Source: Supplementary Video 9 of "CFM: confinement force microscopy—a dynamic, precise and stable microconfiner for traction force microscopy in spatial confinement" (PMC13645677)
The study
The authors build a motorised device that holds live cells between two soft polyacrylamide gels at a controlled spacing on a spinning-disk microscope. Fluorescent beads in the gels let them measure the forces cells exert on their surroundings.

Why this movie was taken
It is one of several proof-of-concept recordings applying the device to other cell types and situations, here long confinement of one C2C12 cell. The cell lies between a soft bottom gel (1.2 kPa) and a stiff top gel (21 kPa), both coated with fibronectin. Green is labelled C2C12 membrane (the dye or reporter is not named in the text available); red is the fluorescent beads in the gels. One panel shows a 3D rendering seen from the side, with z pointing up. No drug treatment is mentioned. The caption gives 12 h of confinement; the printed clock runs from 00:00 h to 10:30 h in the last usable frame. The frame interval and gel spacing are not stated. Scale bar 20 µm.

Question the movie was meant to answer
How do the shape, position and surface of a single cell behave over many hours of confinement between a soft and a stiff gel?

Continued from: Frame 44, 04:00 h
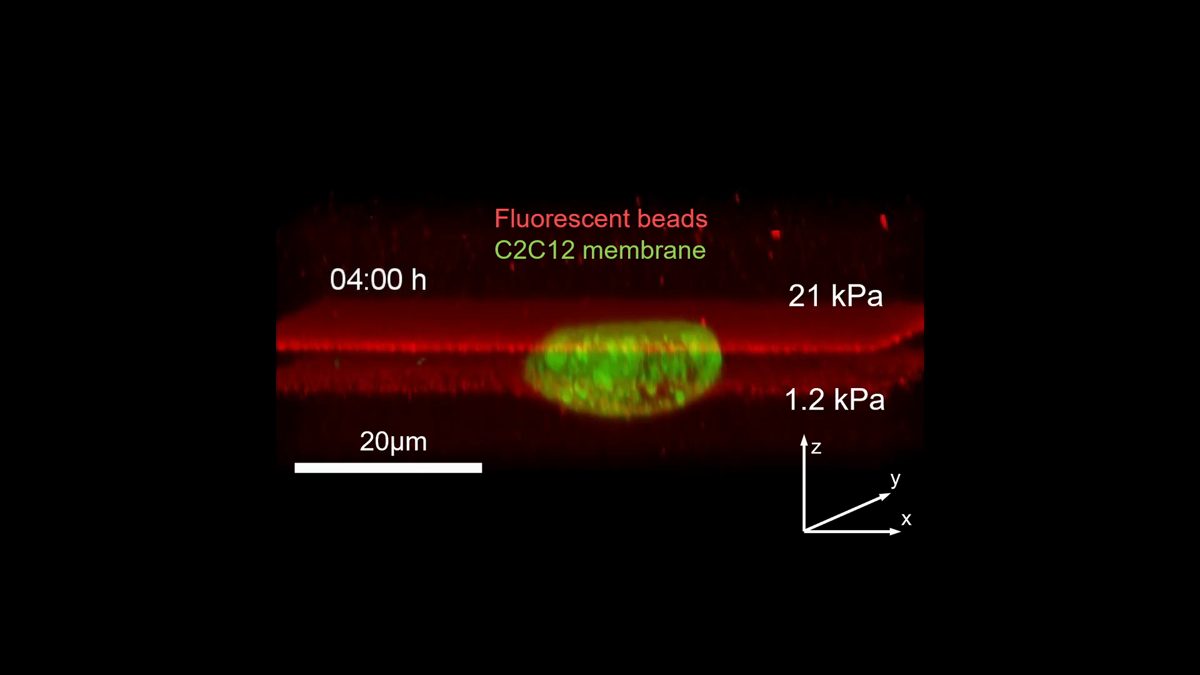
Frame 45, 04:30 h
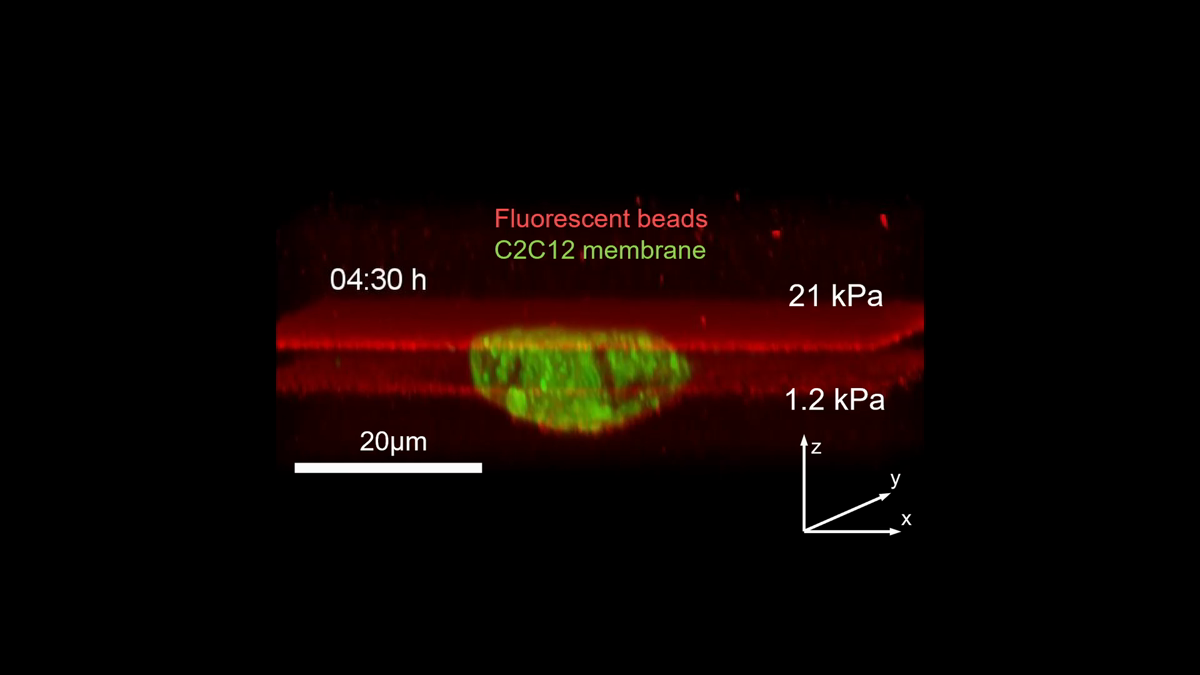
The myoblast stops shortening and shifts bodily along the gap, its first clear displacement. Against steady beads, the end under the clock label advances nearly 6 µm and the opposite end follows by about 3 µm, so the cell's midpoint moves about 4.5 µm and its length recovers to roughly 23.5 µm. Losing the tail adhesion may have freed it to move, by new protrusion, cortical flow or slippage; one interval cannot separate directed migration from a passive shift.

The dip in the soft gel travels with the cell and its lowest point descends another 1.5–2 µm, though movement in depth could contribute in this oblique view. The moving dip fits an elastic gel loaded locally by the cell rather than permanently deformed.

A steep, membrane-poor cleft now crosses the cell off-centre. It could be a surface fold, a gap between membrane-rich compartments or an early furrow. The outer outline is not clearly pinched, so division remains unproven, and re-elongation favours transient rounding.

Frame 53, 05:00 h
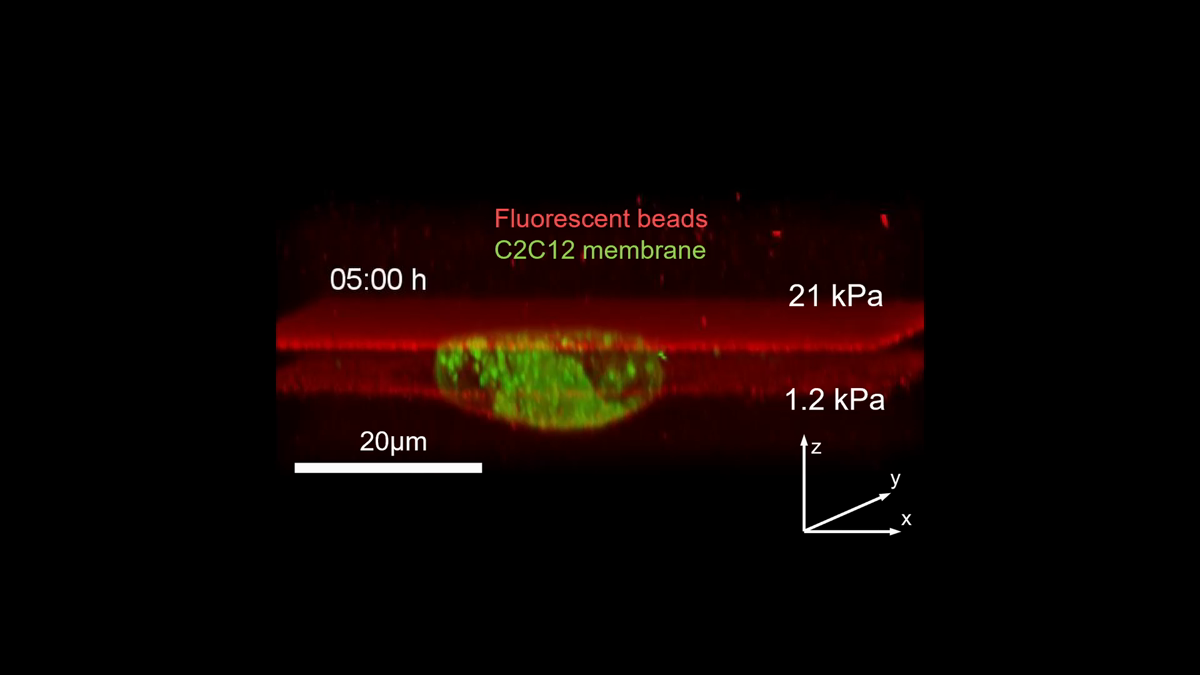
The myoblast keeps moving the same way along the gap, now more evenly at both ends. Against steady beads, the end under the clock label advances about 3.5 µm and the rear follows by about 3 µm, leaving the length near 24 µm. A second step in one direction favours migration over a single slip after the tail let go, though slow drift of a weakly attached cell remains possible. The rear rounds off. A small bright particle beside it could be a torn membrane remnant, but similar particles drifted through the gap well away from the cell in earlier volumes, so floating debris is at least as likely.

The soft-gel dip travels with the cell and becomes only about 0.3 µm shallower, so the cell still loads the gel almost as strongly.

The off-centre cleft has widened into a membrane-poor compartment holding scattered bright vesicles, and a smaller clear pocket has opened at the leading end. Labelled membrane is now densest in the middle and against the soft gel, and the outline is not pinched. That weakens the early-furrow reading and suggests internal membranes are being redistributed away from both ends; the clear spaces could hold the nucleus, vesicle-poor cytoplasm or the start of blebs. Without a chromatin label, mitosis without cleavage cannot be excluded.

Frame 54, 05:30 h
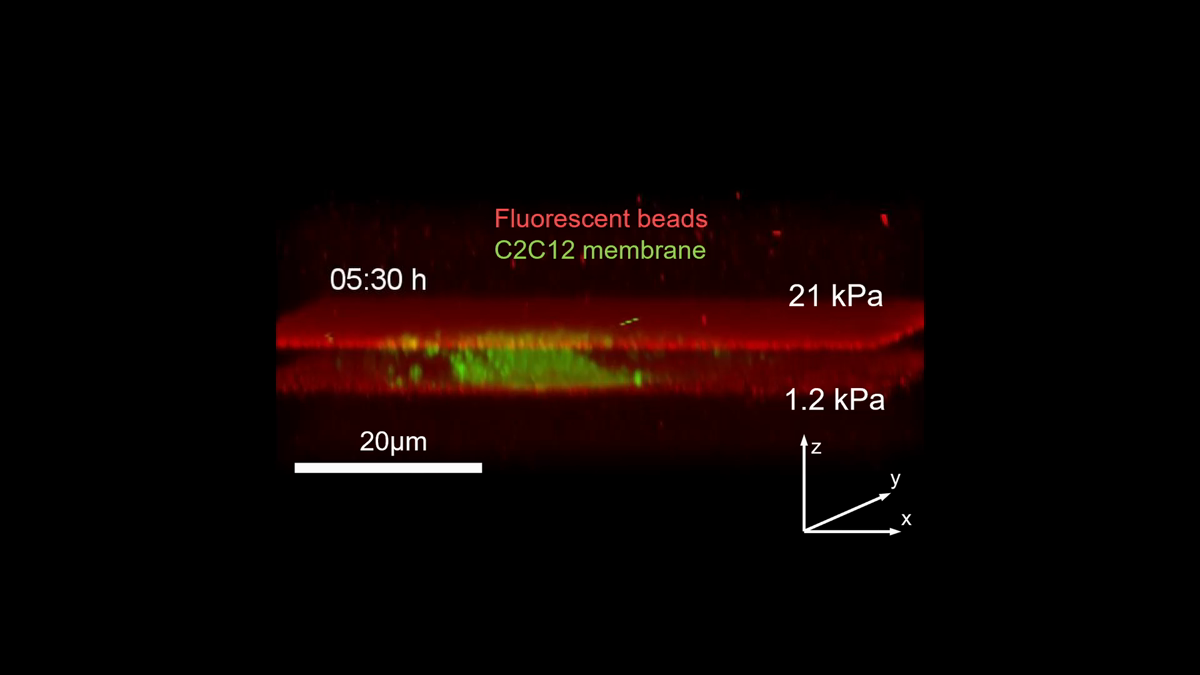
The myoblast abruptly stops bulging and extends into a long, low body, and the soft gel springs back. Its lower face rises about 4 µm and the dip falls from about 4 µm to under 0.5 µm, while the gel spacing away from the cell holds steady. This supports the idea that the deep dip was elastic and maintained by the rounded cell.

Both ends extend within this one interval. A faintly labelled envelope now reaches about 7–8 µm beyond each former end, so the cell grows from about 25 to 39–40 µm long. Vesicle-like spots lie inside it toward the clock label. At the opposite end the membrane-poor compartment has widened into the envelope, above a dense wedge along the soft gel. The visible side profile keeps roughly the same area, so height has been traded for length; changes in depth are hidden. Extension both ways argues against simple directional migration.

The cell may be respreading as cortical tension falls and adhesions re-form, or the cortex may have given way so that pressure drives large blebs from both ends. In another cell type, mitosis under a stiff gel produced blebs as long as the cell itself (PMC7063569). The membrane signal falls by about 30%, which would fit rupture, though very dim membrane may escape detection. No furrow is seen, although a daughter could be hidden in depth.

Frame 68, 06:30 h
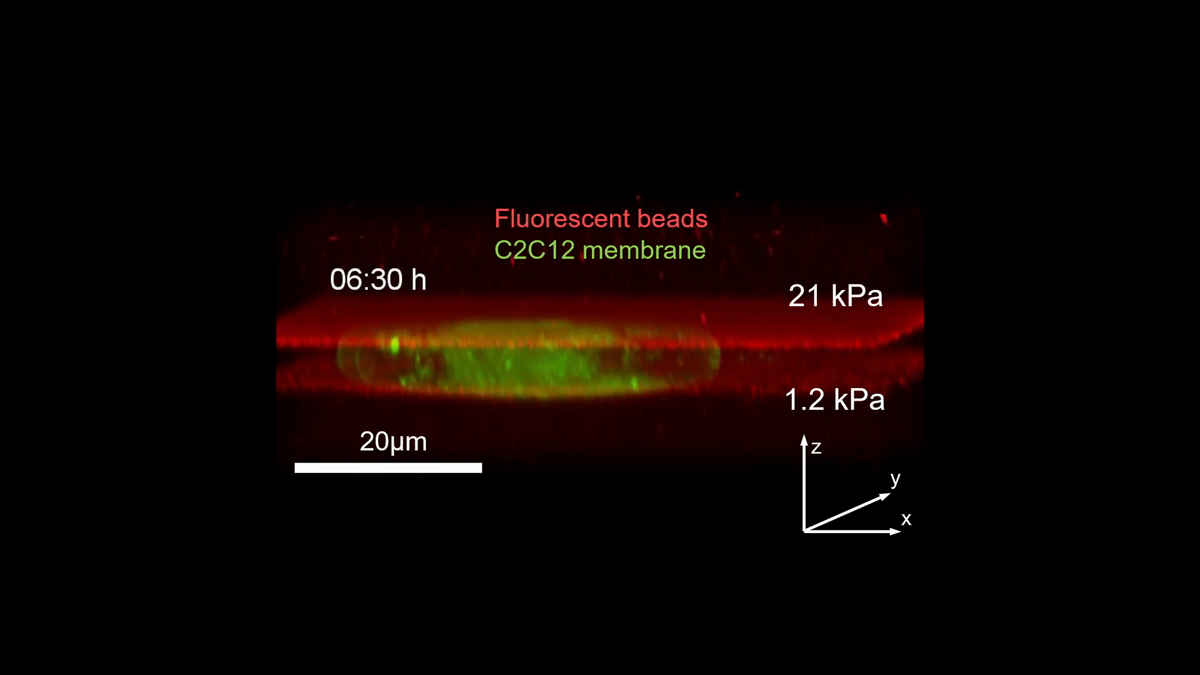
The myoblast holds its stretched shape, and its interior has largely stopped rearranging. The end under the clock label gains only about 2 µm more by 06:00 h, bringing the faint envelope to about 41 µm, and half an hour later the length is the same. Smooth, convex rims now stand out at both ends around the dense central body. The membrane pattern inside, including a bright spot in the wedge near the soft gel, keeps its place across all three volumes, whereas until 05:30 h it was reshuffled from one half hour to the next. Active transport may therefore have ceased at about the time the cell collapsed, which makes injury more likely than healthy respreading, although a quiescent living cell is possible.

The rounded, membrane-poor ends could be large blebs in which membrane has lifted off the cortex, or thin respread lamellae seen obliquely. Ordinary blebs retract in 1–2 minutes (PMC4632591), so these would have to be stable blebs or swelling of an injured cell. The membrane signal rises by about half while specks on the gel hardly brighten, so the cell really gains label, perhaps as a dye reaches more membrane. A broad, shallow dip of about 1 µm returns in the soft gel, so the cell loads it again; passive swelling could be enough. An intact-looking rim alone does not show viability.

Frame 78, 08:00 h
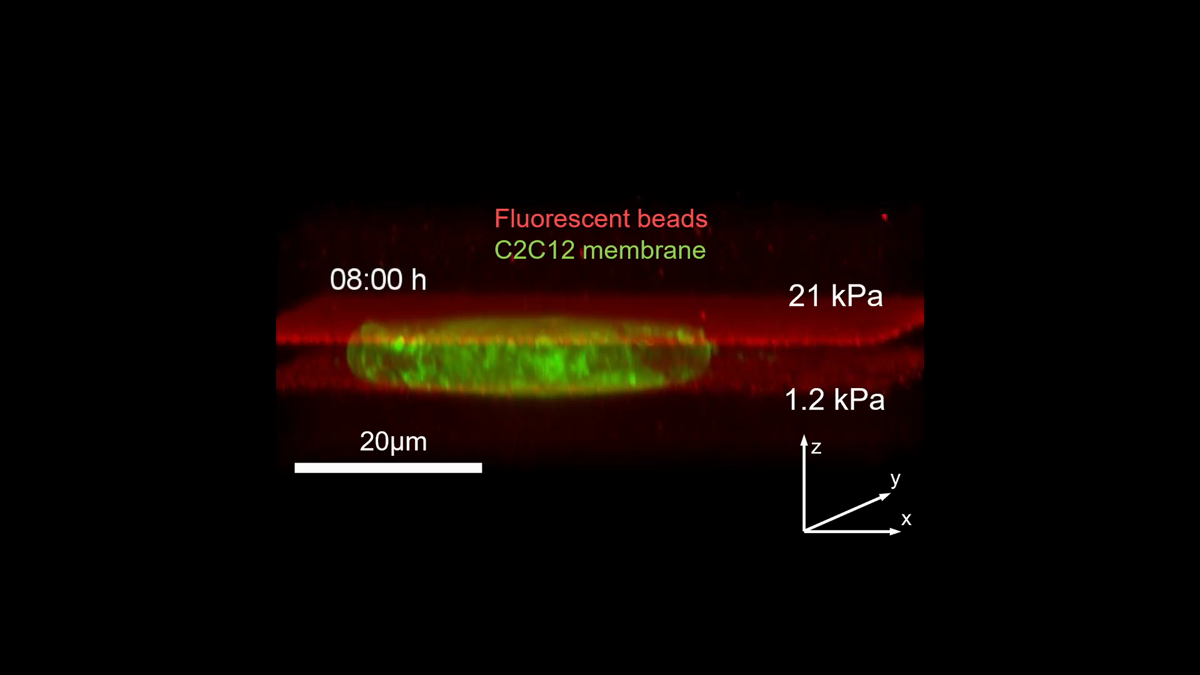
The myoblast's envelope slowly shrinks while its interior stays almost fixed, which strengthens the case for injury or death over healthy respreading. Both rounded ends draw in steadily by about 1 µm each, from roughly 41 to 39 µm overall. Thin lamellae probably would not withdraw so evenly; a swollen or blebbed envelope losing volume fits, though weak contraction remains possible. By 08:00 h a low, dim dome, possibly a small bleb, sits on the end under the clock label beside the stiff gel. A knob also shows at the opposite rim, but it lies where a stationary speck was seen before the envelope spread over that place, so it is probably that speck being uncovered rather than a new protrusion.

The membrane label brightens throughout, and proportionally most in the formerly dim ends, where it at least doubles. If the marker is a dye, a leaky membrane could let it reach internal membranes; condensing contents could also brighten them. The patches stay where they were as they brighten, as expected if active transport has ceased.

The soft-gel dip barely changes, so a passive, compressed body may be enough to maintain it, without active force.

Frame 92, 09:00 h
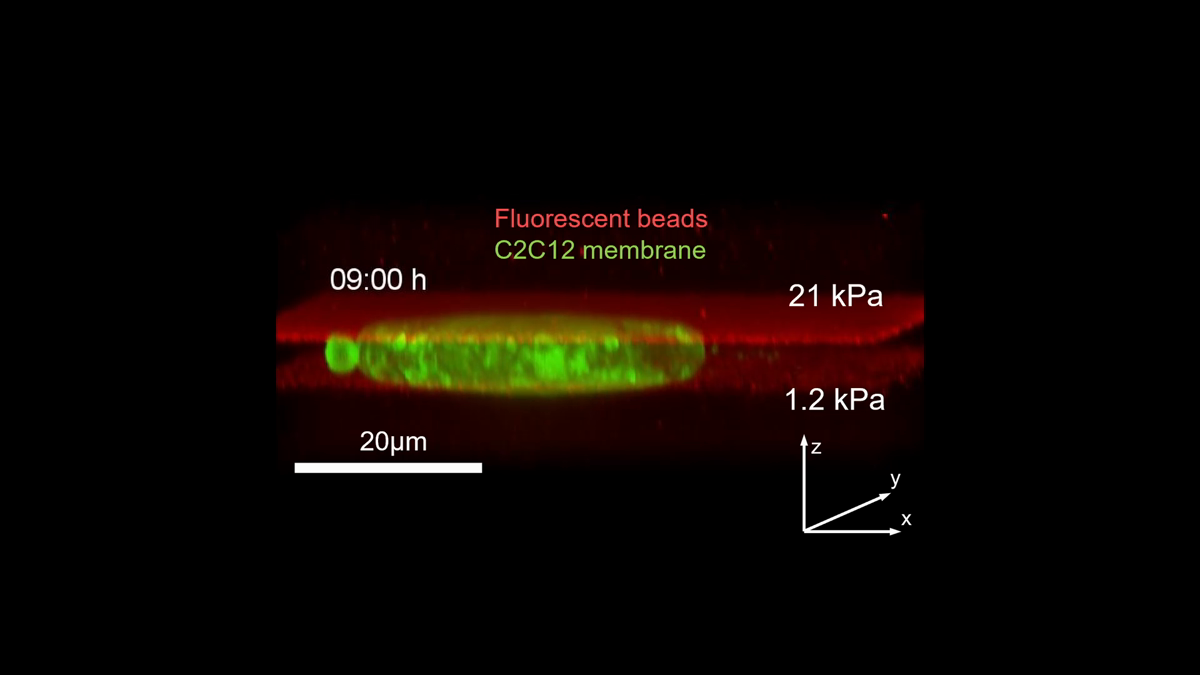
The myoblast gains a bright, persistent sphere at one end as its main envelope keeps shrinking. By 08:30 h the sphere, about 3 µm across, abuts the end under the clock label, close to the stiff gel, and the low dome seen there at 08:00 h is gone. By 09:00 h it is about 4 µm and extends deeper into the gap. Its outer edge stays put while the main body retreats from it. A bleb swelling under internal pressure without a cortex to pull it back is one explanation, since ordinary blebs retract within 1–2 minutes (PMC4632591). But the sphere is about twice as bright as the envelope end beside it at 08:30 h, and a bleb drawn from that dim membrane should be dim too. Extruded membrane-rich material or a drifting body stuck to the cell is therefore also plausible, and no connecting neck is resolved.

The main envelope shortens from about 39 to 37 µm, more at the sphere's end. Most internal membrane patches stay in place and brighten slightly, but a new rounded vesicle appears near the stiff gel by 09:00 h, so the interior is not completely inert; passive swelling could produce it. Continued shrinkage with an almost fixed interior still favours injury or death, although no viability marker confirms it. The soft-gel dip barely changes, so this surface event does not noticeably alter the cell's load.

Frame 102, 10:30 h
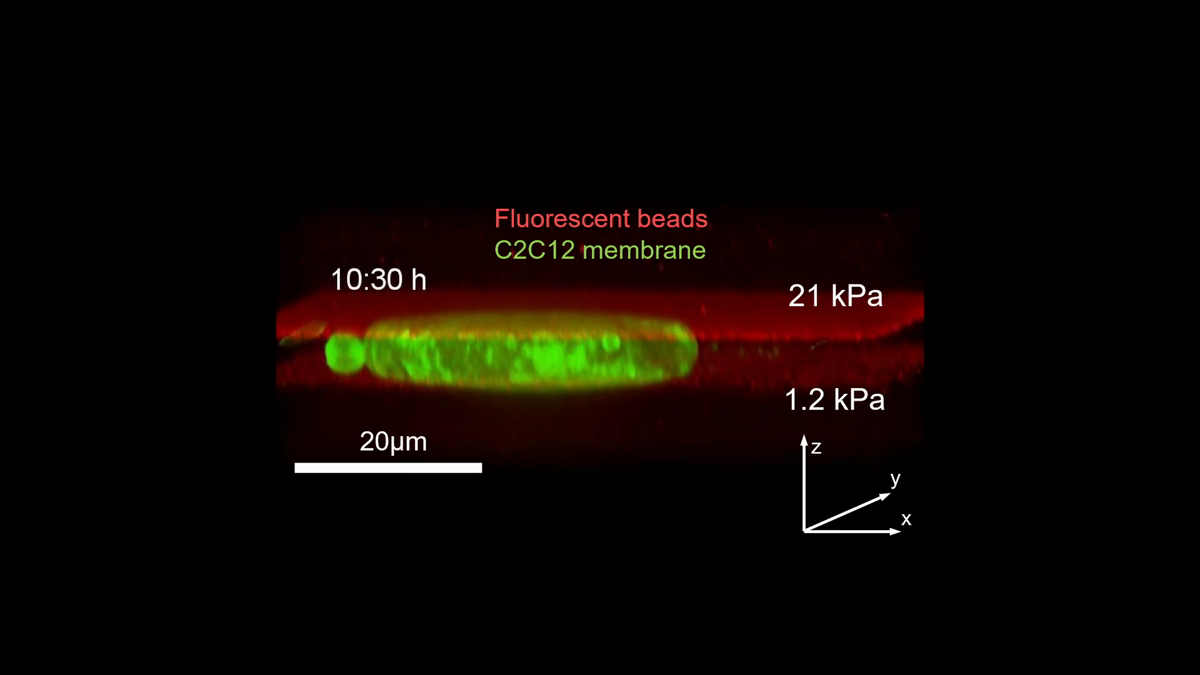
The myoblast looks close to a terminal, nearly static state: its envelope still shrinks, but more slowly, while the attached sphere swells slightly. Over 90 minutes the envelope shortens only from about 37 to 35.5 µm, drawing in about 0.4 µm beside the sphere and 0.8 µm at the other end. The sphere keeps its outer edge in place but becomes rounder, slightly brighter and about 4.2 µm across, staying against the retreating envelope. Lasting contact fits a bleb or extruded material better than a free fragment, but a body stuck to the gel and touched by the cell would look the same; a neck remains unresolved, and the sphere is still clearly brighter than the membrane beside it.

Internal membrane patches hold their relative positions, as expected without active transport. The rounded vesicle near the stiff gel becomes a clearer ring and perhaps enlarges slightly, which passive swelling could explain. Both gels shift together by a fraction of a micrometre, but the soft-gel dip persists, so a largely inactive body can probably sustain it. Injury or death remains likeliest, without viability proof.

At 10:30 h a thin, membrane-labelled outline appears beyond the sphere along the stiff gel, possibly a neighbouring cell's protrusion; one volume cannot distinguish it from debris.

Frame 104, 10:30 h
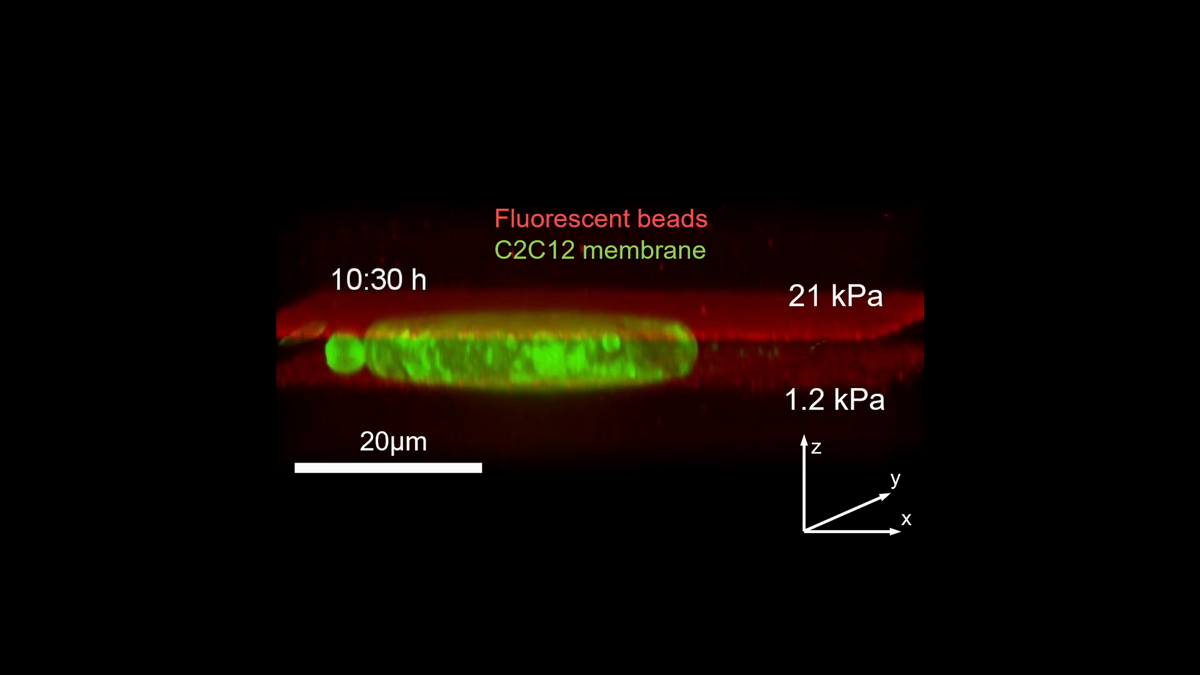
The myoblast shows no further change: the clock still reads 10:30 h, and its envelope, attached sphere, internal membrane patches and shallow dip in the soft gel are identical. The same volume is being held, so it adds no evidence that the cell has become static, and the thin outline along the stiff gel stays unidentified.

Across the whole recording, the cell did not keep a stable shape. It shortened over about four hours, rounded and pushed into the soft gel, shifted along the gap, then within one interval, by 05:30 h, extended at both ends into a long envelope that later slowly shrank around a nearly fixed interior. The soft gel followed these changes, as its low stiffness predicts. The stiff gel's visible edge stayed straight, but it lies in front of the cell, so small local deformation above the cell is not excluded.

If the cell was injured or dying, confinement need not be the cause: repeated illumination, limited nutrient exchange or failed division could contribute, and one cell without an unconfined control or viability marker cannot separate them.

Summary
A C2C12 myoblast balances cortical tension, adhesion and internal pressure against two fibronectin-coated gels, and visibly deforms the softer one. From 00:00 to about 03:00 h the elongated cell shortened from about 33 to 27 µm, drawing in both ends and thinning one into a beaded tail, probably through actomyosin contraction against remaining adhesions. By 04:00 h the tail had gone and the cell had rounded to about 21 µm, pressing deep into the soft gel. It then shifted along the gap until 05:00 h, carrying the dip with it, while membrane-poor zones opened toward both ends. By 05:30 h it had collapsed to a low body, both ends had extended to give a faint envelope 39–40 µm long, and the soft gel had sprung back. From then on the internal membrane pattern stayed nearly fixed. The envelope reached about 41 µm at 06:00 h and shrank to about 35.5 µm by 10:30 h, the membrane signal roughly tripled after 05:30 h, and a bright sphere appeared beside one end from 08:30 h. Injury or death is the likeliest late state, but unproven.

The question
The movie answers this partly. This cell's shape was not stable: it was elongated at 00:00 and 01:00 h, round at 04:00 h, and a long, blunt-ended envelope by 05:30 h and until the end. Its clearest displacement came between 04:00 and 05:00 h. Its surface changed from tapered and patchy to smooth and convex, later with an attached sphere. The soft gel dipped about 0.5 µm early on, about 4.5 µm at 04:30 h, under 0.5 µm at 05:30 h and about 1 µm afterwards, so its deformation was mostly elastic. Half-hour sampling misses brief blebs and ruffles, and the oblique view hides depth and volume; the stiff gel's edge lies in front of the cell and cannot show local dents. One cell without an unconfined control cannot show that confinement or the stiffness difference caused these changes.

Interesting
1. The cell rounded, then extended at both ends within about two hours. This could be mitosis failing under confinement, or lost adhesion followed by injury. MCF10A cells in mitosis under a stiff gel formed blebs as long as the cell itself, though none did under a soft gel (PMC7063569). Confidence is high for the sequence and low for the cause. Chromatin and microtubule labels would test for mitosis; bead-derived forces with myosin inhibition would test contractility.

2. Internal membrane stopped rearranging at about 05:30 h, together with the collapse, and brightened while specks on the gel hardly did. This suggests halted transport with the label gaining access to more membrane. The later sphere may be a bleb lacking cortical retraction, but it was up to twice as bright as the adjacent envelope, so extruded material or an adhering body is possible. Confidence is moderate for the arrest and low for the sphere. A viability dye, an actin reporter and photobleaching across the contact would test this; reduced illumination and unconfined controls would test phototoxicity.

3. Tiny membrane-labelled specks lie along the track of the retracted tail. None was detectable at 04:00 h, after the tail had gone; they appeared between 04:30 and 05:30 h and then mostly stayed put, one being covered by the envelope and uncovered again. They are more likely settled debris, or remnants that took up label late, than pieces seen being torn off. Confidence is low. Faster imaging with integrin and membrane labels would show their origin.

